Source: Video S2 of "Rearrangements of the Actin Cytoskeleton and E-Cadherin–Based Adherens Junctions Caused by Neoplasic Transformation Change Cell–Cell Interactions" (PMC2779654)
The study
The authors compare a nontransformed epithelial cell line derived from rat liver (IAR-2) with two kinds of transformed descendants: IAR-6-1, transformed in vitro with the carcinogen dimethylnitrosamine, and IAR1170, transformed with N-RasG12D. They examine the actin cytoskeleton, E-cadherin-based cell-cell junctions and cell behaviour in culture.

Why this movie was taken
It is one of three matching time-lapse recordings of sparse cultures, one per line; this one shows IAR-6-1 cells with no drug treatment described. It is a single greyscale transmitted-light view of living cells with no fluorescent marker; the paper does not state the exact optical mode for this movie, though the frames look like phase contrast. Images were taken every 5 min for 360 min (73 frames), and the elapsed time is printed at top right. There is no scale bar in the frames shown.

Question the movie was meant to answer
How do the individual cells behave over six hours in sparse culture, at their free edges and where they meet neighbours, and what happens to their positions and contacts?

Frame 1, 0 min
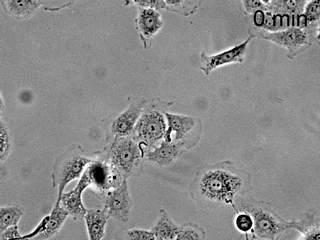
These are rat liver epithelial cells transformed by dimethylnitrosamine, spread on a flat substrate and only loosely gathered into groups. In nontransformed epithelia, Arp2/3-driven actin assembly pushes lamellipodia out at free edges. When two edges meet, E-cadherin clusters, protrusion there is damped, and a circumferential actin bundle helps hold the cells in a stable sheet. Transformation often disturbs that switch from crawling to adhering, so the question is whether these cells keep protruding, and whether their contacts hold, slip or break.

At the start the cells are in mixed states. Several at the margins of the central island spread thin, organelle-poor lamellae with ruffled rims into open substrate, while granular cytoplasm stays around nuclei with prominent nucleoli. A broad cell below the island has such a lamella around most of its perimeter, so it has no single obvious front. In contrast, a spindle-shaped cell is drawn out between a ragged, spiky end and a thin process reaching toward a neighbouring group. The island itself is loosely packed, with open gaps bridged by stretched cells, which suggests tension across limited contacts. One rounded, dark cell tethered by thin strands is probably mitotic, though a detaching cell could look similar. Direction and contact stability cannot be judged from one frame.

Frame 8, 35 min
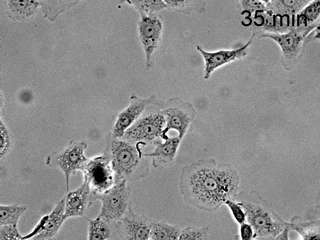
The rounded cell was mitotic, as suspected: it cleaves between 10 and 20 min, and by 35 min its two daughters are elongating, an early stage of respreading. One daughter lies along the tether to the broad neighbour, so that attachment probably served as a retraction fibre or residual contact that guides spreading.

Elsewhere, protrusion is vigorous but short-lived. The cell on the island's left flank loses its wide lamella and contracts to a spiky body with a thin tail, while the cell at the island's centre pushes a new lamella into the open space below it. The right-hand cell shifts its lamella from its side toward its top, leaving a smooth, taut edge. The broad cell keeps its near-complete rim yet shifts modestly away from the dividing pair.

Contacts yield without the group scattering. The island's lower-right cell now reaches its neighbour through a thin strand, and the gap there persists. Contractile pull on weakly reinforced adhesions could explain this, but the junctions themselves are not labelled.

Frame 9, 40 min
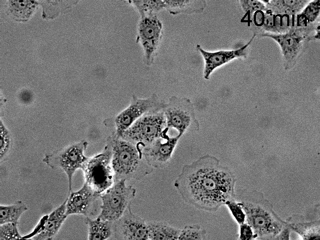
Free edges keep protruding, and one of these protrusions now fills a space inside the group. The island's lower-right cell, which at 35 min touched its neighbour through a thin strand, has spread a lamella across that gap until it meets or overlaps the central cell's lamella. The strand was therefore not a contact about to fail, and the gap I called persistent was temporary, although the bright hole beside it stays open. Within five minutes, Arp2/3-driven spreading is the likely cause; whether E-cadherin has engaged there cannot be seen.

Lamellae also switch sites. The left-flank cell has regrown one on its outer side, the upper-left island cell sends a small new one into open substrate, and the right-hand cell extends again from its side. The broad cell enlarges its rim away from the dividing pair, yet its nucleus barely moves. So protrusion is outpacing translocation, probably because no front stays dominant for long. The spindle cell and the two daughters change little.

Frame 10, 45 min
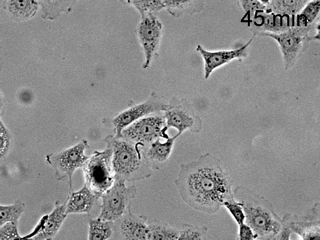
The island is shifting its internal contacts: one narrows while another region closes up. The lower-right cell's body and nucleus move toward the central cell, while the right-hand cell advances its side lamella outward. The broad bridge between them thins to a strand, and its taut outer edge becomes notched. Actomyosin pulling on a limited contact would explain this, though the strand still holds. The upper-left cell also draws into a narrow arch tapering to a stalk, and a sharper bright cleft marks its border with the neighbour. That could be thickening or partial separation; the halo alone cannot distinguish them.

Protrusion and retraction coexist at free edges. The central cell's lamella advances further below the island, and the cell beneath it replaces a dark ruffle with a flat one. The cell at the top retracts its pale lower end into a thin tail. The broad cell extends on the side away from the daughters and its nucleus now shifts slightly that way, a first hint that one front may be prevailing.

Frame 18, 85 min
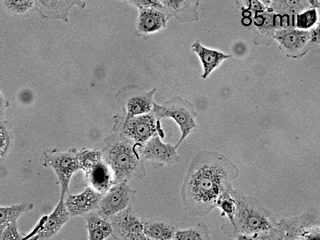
Contacts in this group are remaking themselves: tethers break or thin, and edges reach out again. The right-hand cell's strand to the lower-right cell appears to give way by about 70 min. The right-hand cell first draws up, then sends a tapering process back down and touches that neighbour again by 85 min. So the junction was weak but its loss was reversible, probably because renewed protrusion rebuilds contact; whether E-cadherin re-engages is not visible.

The spindle cell holds its long process until 65 min, then loses it within five minutes and becomes a compact triangle. Such fast recoil suggests stored contractile tension released at a failing tip. The top cell similarly retracts its tail and pulls in against its group.

The upper-left cell collapses from its arch by 60 min, yet its nucleus has moved outward by about one nuclear length over the interval. It keeps a narrow link to the right-hand cell and later spreads a new outer lamella. The daughter beside the broad cell draws up against it, and her link to her sister thins until, by 85 min, it barely reaches. The broad cell's rim has reshaped but its nucleus has scarcely moved, so my hint of a prevailing front was premature.

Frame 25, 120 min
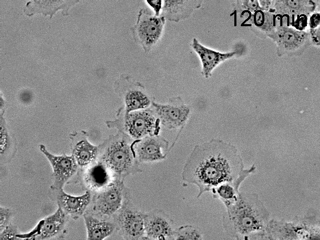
Cells here keep lost ground by protruding again, so stretched contacts need not end in separation. The right-hand cell's rebuilt contact with the lower-right cell thins to a long strand by 100 min but holds to 120 min. From about 110 min, the right-hand cell pushes a lamella from its formerly taut inner edge, and the lower-right cell, compact at 100 min, spreads back toward it. The bright hole between them thus narrows. Renewed Arp2/3-driven spreading is the probable cause, perhaps as tension on that edge relaxes; the strand could be a retraction fibre rather than a true junction.

The broad cell now does translocate, by a little under one nuclear diameter, while its trailing edge draws into concave, spiky remnants, suggesting rear contraction. The small neighbour, the daughter that stayed against it, moves the same way and closes up behind its nucleus, so the two probably remain attached. The top cell also advances into open substrate behind a fluctuating lamella. The former spindle cell stays compact. In the upper-right group, a dark rounded cell appears to divide around 115 min.

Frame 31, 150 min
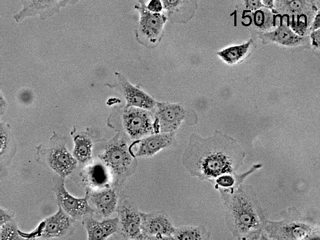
Protrusion now converts a tether into a wide border. From about 130 min the right-hand cell spreads a lamella along its strand to the lower-right cell, which elongates to meet it, and by 140-150 min the two abut and the hole between them has closed. The right-hand cell's lamella then shifts from its upper edge to its outer side, consistent with damped protrusion at the new contact, though E-cadherin recruitment is not visible. The upper-left cell also broadens its narrow link to the right-hand cell.

The former spindle cell, compact for an hour, becomes motile: its trailing corners retract between 125 and 140 min, and its body is drawn toward the upper-right group, probably by actomyosin contraction behind an anchored front. It ends close to that group, but contact is uncertain.

The top cell's advance reverses by 130-140 min, then it respreads. The left-flank cell swaps its tail for a lamella. The broad cell keeps creeping away from its former rear, and its small neighbour follows, suggesting they remain attached.

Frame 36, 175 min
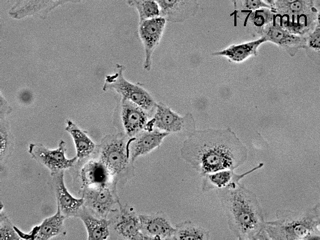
Free edges here lose lamellae about as readily as they gain them, and a single cell can still reach new partners. The top cell's broad lamella tapers from 155 min and is a thin tail by 175 min, while its nucleus stays near the compact neighbour behind it, which is now flattening. Protrusion has probably failed and the cortex contracted around one remaining distal adhesion. The left-flank cell likewise goes from ruffled to concave and spiky, and its neighbour draws out into a spindle, opening the cleft between them although their bases stay joined.

The former spindle cell's contact, uncertain before, now looks real: by 165-170 min a process bridges it to the upper-right group, and its opposite end stretches into a tail. Traction against both ends would explain this.

The right-hand cell's lamella moves from its upper corner to its lower outer side, and by 175 min it meets or overlaps the broad cell's margin. Its border with the lower-right cell persists, now tapered at the outer end. Whether cadherin engages at either new contact is not visible.

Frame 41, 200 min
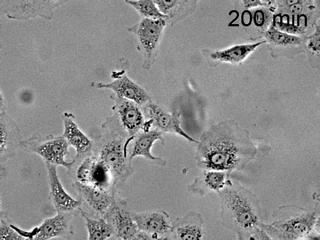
The right-hand cell's contact with the broad cell is real enough to bear load. Its outer lamella ruffles and collapses at 180-185 min, narrowing to a process that still ends at the broad cell's margin. As that margin draws back and the broad cell's nucleus shifts slightly away, the process lengthens into a thin tether by 200 min. Actomyosin tension across a small adhesive patch probably explains this, although the tip could be held by substrate adhesion.

The same cell loses much of its border with the lower-right cell, so the wide contact formed by 150 min was not consolidated. Their outer ends part by about 185 min, and the lower-right cell's edge turns concave while it spreads a lamella downward.

Elsewhere, the broad cell's small neighbour retracts its long process between 185 and 195 min, then spreads on the opposite side. The top cell's tail and the left-flank cell's spiky outer edge become lamellae again, so contracted ends can still restart protrusion. The former spindle cell keeps its bridge while its free tail also spreads.

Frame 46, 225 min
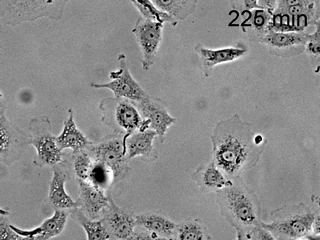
Two load-bearing tethers fail here, so these contacts carry tension but are not reinforced enough to last. The right-hand cell's tether still reaches the broad cell's margin at 205 min and is gone by 210 min. Such recoil within five minutes fits stored actomyosin tension released at a small adhesive patch. The cell's nucleus barely moves at that moment, and the tapered end becomes a broad, spiky edge beside the lower-right cell, which has retracted its own long tail. Their borders come close again, but renewed contact is uncertain.

The broad cell keeps moving away, its nucleus now clearly displaced behind a wide lamella and its rear edge straightened. Its nucleus keeps the same pace before and after the tether fails, so the tether was probably not what held it back. Its small neighbour is drawn out between it and the cell below, so that attachment probably still holds.

The former spindle cell slips from the upper-right group by about 215 min and spreads further at its opposite end, perhaps reversing its polarity. The left-flank cell swings its lamella from its outer side to its top and rounds up against its neighbour.

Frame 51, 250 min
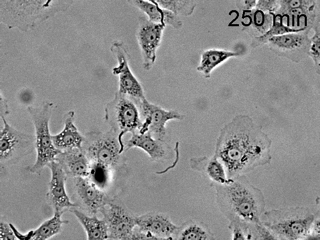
Front and rear are being reassigned, and some of these switches now move the cell body. The left-flank cell, rounded at 225 min, extends its top lamella and draws into a tall spindle by 250 min, keeping a side contact with its neighbour, whose own spike shortens at 240-245 min. The former spindle cell's nucleus shifts modestly away from the upper-right group while the group-facing end thins to a tail, which supports the polarity reversal I suggested. Its new front has narrowed by 250 min, so it may not last.

The broad cell catches a dark particle on its outer lamella at about 240 min, and the particle starts to close on the nucleus. In other cells, beads bound to a lamellipodium ride rearward actin flow in this way (PMC5299216).

The lower-right cell's nucleus moves outward as its lamella spreads that way, leaving a tapered inner end and a wider gap to the central cell. The right-hand cell sends a process down to it, but whether that is an adherens junction cannot be seen.

Retraction remains faster than net movement: the upper-left cell loses its side process by 230 min, and the top cell's tail collapses by 235 min, probably by actomyosin contraction, then regrows by 250 min.

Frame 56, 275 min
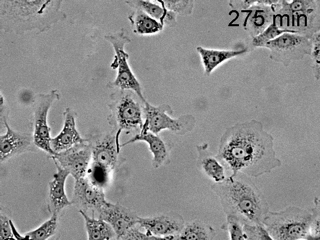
The cells' rears now release abruptly, but body displacement follows only where a front stays ahead. The left-flank cell keeps its top lamella, drops its lower tail between 265 and 270 min and draws its body that way by nearly a nuclear length, still joined to its neighbour at the base. By contrast, the top cell's lower process thins to a spike, then recoils within five minutes, leaving a compact cell against its group. Actomyosin contraction outlasting the distal adhesion probably explains both.

The former spindle cell's new front collapses into a taut triangle while its tail stays anchored, so the polarity reversal I inferred did not persist.

On the broad cell, the captured particle halves its distance to the nucleus and ends beside it while the rim stays spread around the cell. That fits rearward actin flow through the lamella, though the frames cannot show whether the particle has been taken up.

The right-hand cell replaces its outer spike with a lamella by 260 min. Its border with the lower-right cell narrows as that cell bends and spreads away, and its link to the cell above thins but holds. Below the left-flank cell, a gap widens between two neighbours still joined above it, suggesting tension across limited contacts. The drifting dark filament is not a cell process.

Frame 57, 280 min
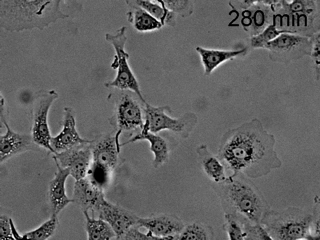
Several free edges contract around fixed points while most cell bodies stay put, so these five minutes show mainly remodelling of the margin. The upper-left cell's ruffled front becomes concave between two darker corners, one of them reaching slightly further out. The faint fan on its lower flank condenses into a spike whose dark tip stays in place. Substrate adhesions probably hold those points while actomyosin pulls the unsupported edge inward and actin assembly persists locally. Its nucleus does not move appreciably, and its narrow link to the right-hand cell holds.

The left-flank cell gathers its leading ruffle into a dark knot, yet its nucleus creeps on at much its recent pace, so a stalled front has not stopped the body behind it. The neighbour joined to its base has a narrower upper end and a sharper lateral strand, probably also from edge retraction, though a contrast shift makes thin lamellae harder to judge.

By contrast, the right-hand cell extends its outer lamella slightly. The former spindle cell remains a taut triangle, suggesting its collapsed front has not restarted.

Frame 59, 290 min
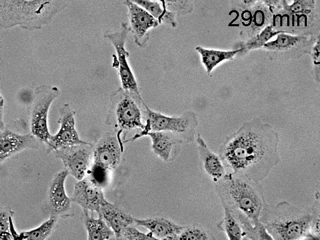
Cells that contracted over the previous interval now re-extend, and contacts are made and lost alongside this. The upper-left cell's flank spike disappears by 285 min, so the anchor I inferred there was short-lived. Its body narrows, probably under actomyosin tension, while the cell beneath spreads a lamella into the vacated space; brighter contrast may exaggerate that spread. The top cell, compact at 280 min, starts a small rim by 285 min and a broader lamella by 290 min. The left-flank cell's front fans out again around its persistent dark knot while its nucleus keeps advancing, and the cell on its outer side presses a broad lamella against its base.

The broad cell's small neighbour sends a long, thin process toward the right-hand cell. The lower-right cell replaces its bent tail with an outer lamella and broadens its border with the right-hand cell. A process from the upper-right group reaches the former spindle cell's tail, re-forming a bridge while that cell stays put. By contrast, the cell below the left-flank pair withdraws its upper process and becomes more rounded, consistent with a weakly reinforced contact. Whether E-cadherin engages at the new contacts remains unseen.

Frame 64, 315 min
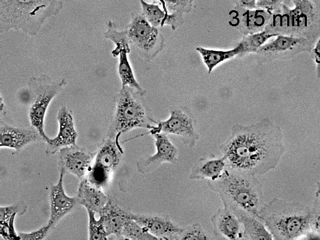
The cells make and lose contacts within minutes, and several now shift bodily. The upper-left cell's long-lived link to the right-hand cell is gone by 295 min, and its freed end becomes a short, hooked process. The cell beneath spreads into a broad triangle. The right-hand and lower-right cells move outward together, the first by about a nuclear length, behind outer lamellae. Their junction with the triangular cell narrows, and the lower-right cell's inner stalk shrinks to a fine fibre.

At 300 min the right-hand cell and the broad cell's small neighbour appear joined by a thin strand. By 305 min it is gone and both have shortened, which fits actomyosin recoil from a small adhesive patch. The small neighbour then enlarges a lamella on the side away from the broad cell while still attached to it.

The top cell's new lamella is followed by its body, bringing it to the upper-left cell's front. The left-flank cell loses its dark knot after 300 min but keeps its fan, and its nucleus follows by about a nuclear length. The rounded cell below it re-extends an upper process, so its withdrawal was reversible. By contrast, the former spindle cell stays put and its bridge holds. E-cadherin's role cannot be seen.

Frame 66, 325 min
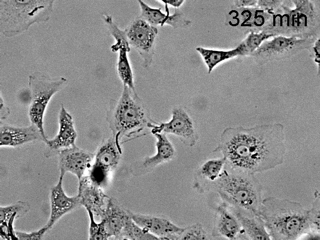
Lamella is being traded around the edges of single cells here, with little net movement of most nuclei. The triangular cell beneath the upper-left cell starts a thin lamella on its outer flank by 320 min, then pushes ruffled membrane from its taut, concave lower edge by 325 min. That edge had been smooth, so new actin assembly can probably restart where actomyosin tension dominated.

The upper-left cell does the reverse: its front narrows to a slim, dark-tipped process and its hooked rear end thins to a strand beside the triangular cell. The top cell's broad lamella likewise collapses to a pointed tail, so its advance has stalled again. The left-flank cell is the exception: its fan straightens between sharp corners while its nucleus still creeps after it. The neighbour joined to its base draws its tip into a spike.

The small neighbour swings its lamella from its outer side to below while its attachment to the broad cell holds, as that cell flattens its upper edge. The former spindle cell keeps its bridge. Contacts therefore outlast these margin changes here, though their composition is unseen.

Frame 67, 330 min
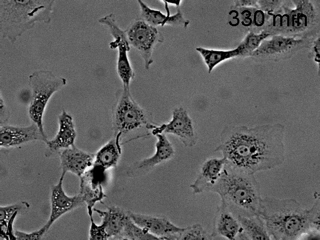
A broad contact in the lower part of the field comes apart within five minutes. At 325 min the cell under the out-of-focus dark body merges smoothly with the chain of cells below it. By 330 min its edge has pulled back into a dark, jagged margin, open substrate separates them, and each side keeps spikes or thin strands, while a narrow process still holds one lower neighbour. The central cell, above the dark body, narrows and darkens at the same time. Actomyosin recoil across a weakly reinforced border is the likely cause, though loss of substrate adhesion or of simple overlap could look similar. My earlier remark that contacts outlast margin changes therefore does not hold generally.

Most other edges draw in too. The small neighbour's lower lamella condenses to a dark-tipped corner, yet its attachment to the broad cell persists. The top cell's tail also gains a dark tip, probably a remaining adhesion. By contrast, the triangular cell's lower ruffles flatten, leaving a smooth edge that lies slightly further out than before, so that protrusion is not simply undone; the fine fibre below it is the one left earlier by the lower-right cell. The former spindle cell and its bridge are unchanged.

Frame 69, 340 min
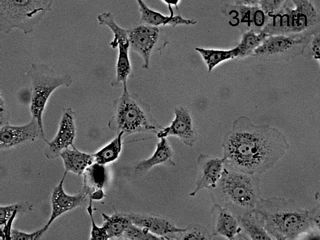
Retraction and renewed protrusion now run side by side, and the broken border stays open. The cell under the out-of-focus body pulls its jagged margin into a compact dark stub by 340 min, while its former partner keeps a pointed corner across open substrate. This rules out simple overlap briefly hidden and fits actomyosin contraction continuing after detachment, though one narrow process still links the stub region to a lower neighbour. The central cell just above it narrows further, its free edges becoming taut, and its pointed end still reaches the triangular cell.

By contrast, the triangular cell spreads thin lamellae from both flanks while its lower edge tightens again into a smooth arc. The small neighbour extends a new lamella upward as its lower end tapers to a tail, and it stays attached to the broad cell, whose rim bulges at the top and outer side without clear nuclear displacement. The left-flank cell's dark corner flattens into pale lamella, so actin assembly probably restarts at a recently contracted site; its nucleus moves on behind this front as its rear draws out thin. The former spindle cell and its bridge are unchanged.

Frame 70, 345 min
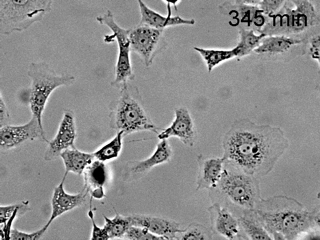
Retraction fibres and tails are giving way to lamellae in several cells, so contraction again seems to precede renewed protrusion. The small neighbour loses its dark-tipped lower tail, leaving a short, pale edge that ends much closer to its body. That fits actomyosin recoil after the tip adhesion failed, yet the cell remains attached to the broad cell. The lower-right cell likewise drops its outer spike and appears to widen the thin fan on its opposite side, while its stalk to the right-hand cell holds. The top cell replaces a curled strand with a lamella along its outer flank. A cell in the lower-right group spreads a wide, ruffled rim into open substrate.

By contrast, the upper-left cell's front becomes spikier. The dark knot on its side is a particle that drifted in free and lodged there by about 175 min, so its swing outward and forward now is not protrusion of the cell, although the surface holding it may have moved. That cell's junction with the triangular cell looks paler and broader, although overall brightness has shifted. The broken border remains open, and its stub, now smoother, has not respread. The former spindle cell is unchanged.

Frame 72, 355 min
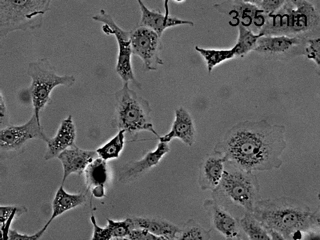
Net movement and renewed protrusion now occur together in two cells. The lower-right cell, whose locomotion had often stalled, extends its outer fan and its nucleus follows in the same direction, while its inner stalk still reaches the right-hand cell. Actin-driven spreading with adhesion at the front probably supplies the traction; whether the stalk is a cadherin junction is unknown. The left-flank cell moves at least as far behind its own lamella, its rear stretched into a thin tail that stays joined at its old base.

Beneath the out-of-focus body, the narrow process to the lower neighbour thins as its dark swelling retracts into that neighbour. A fine strand survives, which fits actomyosin recoil along a retraction fibre; the broken border has not resealed.

A new rim, probably the broad cell's, spreads over or against the small neighbour's upper side, so protrusion there is not clearly damped by contact. The small neighbour itself rounds up within a smoother lamella. The top cell ruffles at its lower end. The particle riding on the upper-left cell shifts further toward that cell's front, while its lower end narrows toward the triangular cell without separating. The former spindle cell and its bridge stay put.

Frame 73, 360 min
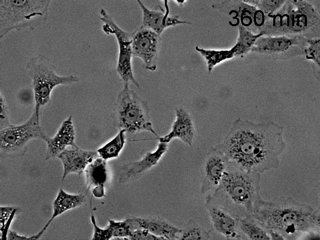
Retraction takes back much of the latest protrusion, and at least one more thin contact seems to fail. The top cell's ruffled lower end collapses within five minutes into a compact dark tip, and the upper-left cell's front narrows to a slim point as the faint fan beside its stalk condenses into a spike. Actomyosin contraction around the remaining adhesions probably explains all three. The stalk to the triangular cell still holds.

Beside the out-of-focus body, a process that reached the spindle-shaped cell below now ends short of it, leaving a gap; a very thin strand could go unseen.

By contrast, the left-flank cell lengthens its side process while its nucleus advances a little more and its thin rear stays attached. The broad cell pushes its rim outward near the small neighbour, which narrows but stays attached. The former spindle cell and its bridge are unchanged.

Over six hours these cells keep protruding and rebuilding contacts, and a few travel several nuclear lengths, without consolidating a stable sheet. That is consistent with weakly reinforced adhesion, though E-cadherin was never visible.

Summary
These transformed epithelial cells move by a repeating cycle. A thin lamella spreads, probably by Arp2/3-driven actin assembly. It often then stalls and is pulled into spikes or tails, probably by actomyosin contraction, until an adhesion fails or spreading restarts. Margins change within 5-10 min while most nuclei move far more slowly. A few cells nevertheless travel: the upper-left nucleus moves about five nuclear lengths in six hours, the left-flank nucleus about five from 225 min on, and the broad cell's about three, mostly between 85 and 275 min.

A mitotic cell divided at 10-20 min. The spindle cell lost its long process between 65 and 70 min. The right-hand and lower-right cells built a wide border by 150 min, lost much of it by about 185 min, and were still joined at narrow tips at 360 min, where a dark particle hides the junction. The right-hand cell's tether to the broad cell failed between 205 and 210 min, and a broader border in the lower group parted between 325 and 330 min. Meanwhile, the upper-left cell met the top cell by 315 min. The compact island of 0 min thus became an open chain, although some contacts persisted.

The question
The movie answers the behavioural question clearly for this field. Free edges keep protruding and retracting throughout. Contacts form readily but are often narrow, stretched and short-lived, and cells exchange neighbours without fully dispersing. Comparing 0, 120, 250 and 360 min shows the island opening into a chain. The 150-185, 205-210 and 325-330 min intervals show contact loss.

Persistence varies: the broad cell and its small neighbour stay attached while both shift position, and the former spindle cell keeps its re-formed bridge from 290 min. In the companion recording of nontransformed IAR-2 cells, by contrast, a four-cell island keeps its borders for 195 min while its free rim still protrudes, so motile edges alone do not open contacts.

The molecular explanation is only partly addressed, because junctions, actin and force are unseen here. Other work finds that IAR-6-1 cells keep E-cadherin, migrate singly and collectively and form contacts that can break (PMC11083118), with E-cadherin in dynamic radial junctions instead of stable linear ones (PMC4514802). Weakly reinforced rather than absent adhesion fits this movie.

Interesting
Retraction sometimes precedes new protrusion: the top cell recoils between 265 and 270 min, stays compact, then spreads from 285 min. The order is not fixed, since the former spindle cell's far end was already spreading before it slipped free near 215 min. Falling tension might release actin assembly, but I am unsure of the cause. Cutting tethers by laser, with and without myosin inhibition, while imaging F-actin would test it.

The broad cell keeps a wide lamella for six hours yet its nucleus shifts clearly, whereas its neighbours become spiky and polarised. A particle caught on this lamella near 240 min reached the nucleus by about 275 min, as expected if actin flows rearward, although uptake is possible. The line may contain cells with different cytoskeletal states or ploidy; that is speculative. Tracking beads on many cells, then staining DNA, actin and focal adhesions, would test it.

The small neighbour, a daughter of the early division, loses its link to its sister by about 90 min but keeps its attachment to the broad cell while other contacts fail. The pair may simply pull less on each other because they move the same way. Confidence is low from one example. Tagged E-cadherin with traction-force imaging would test this.

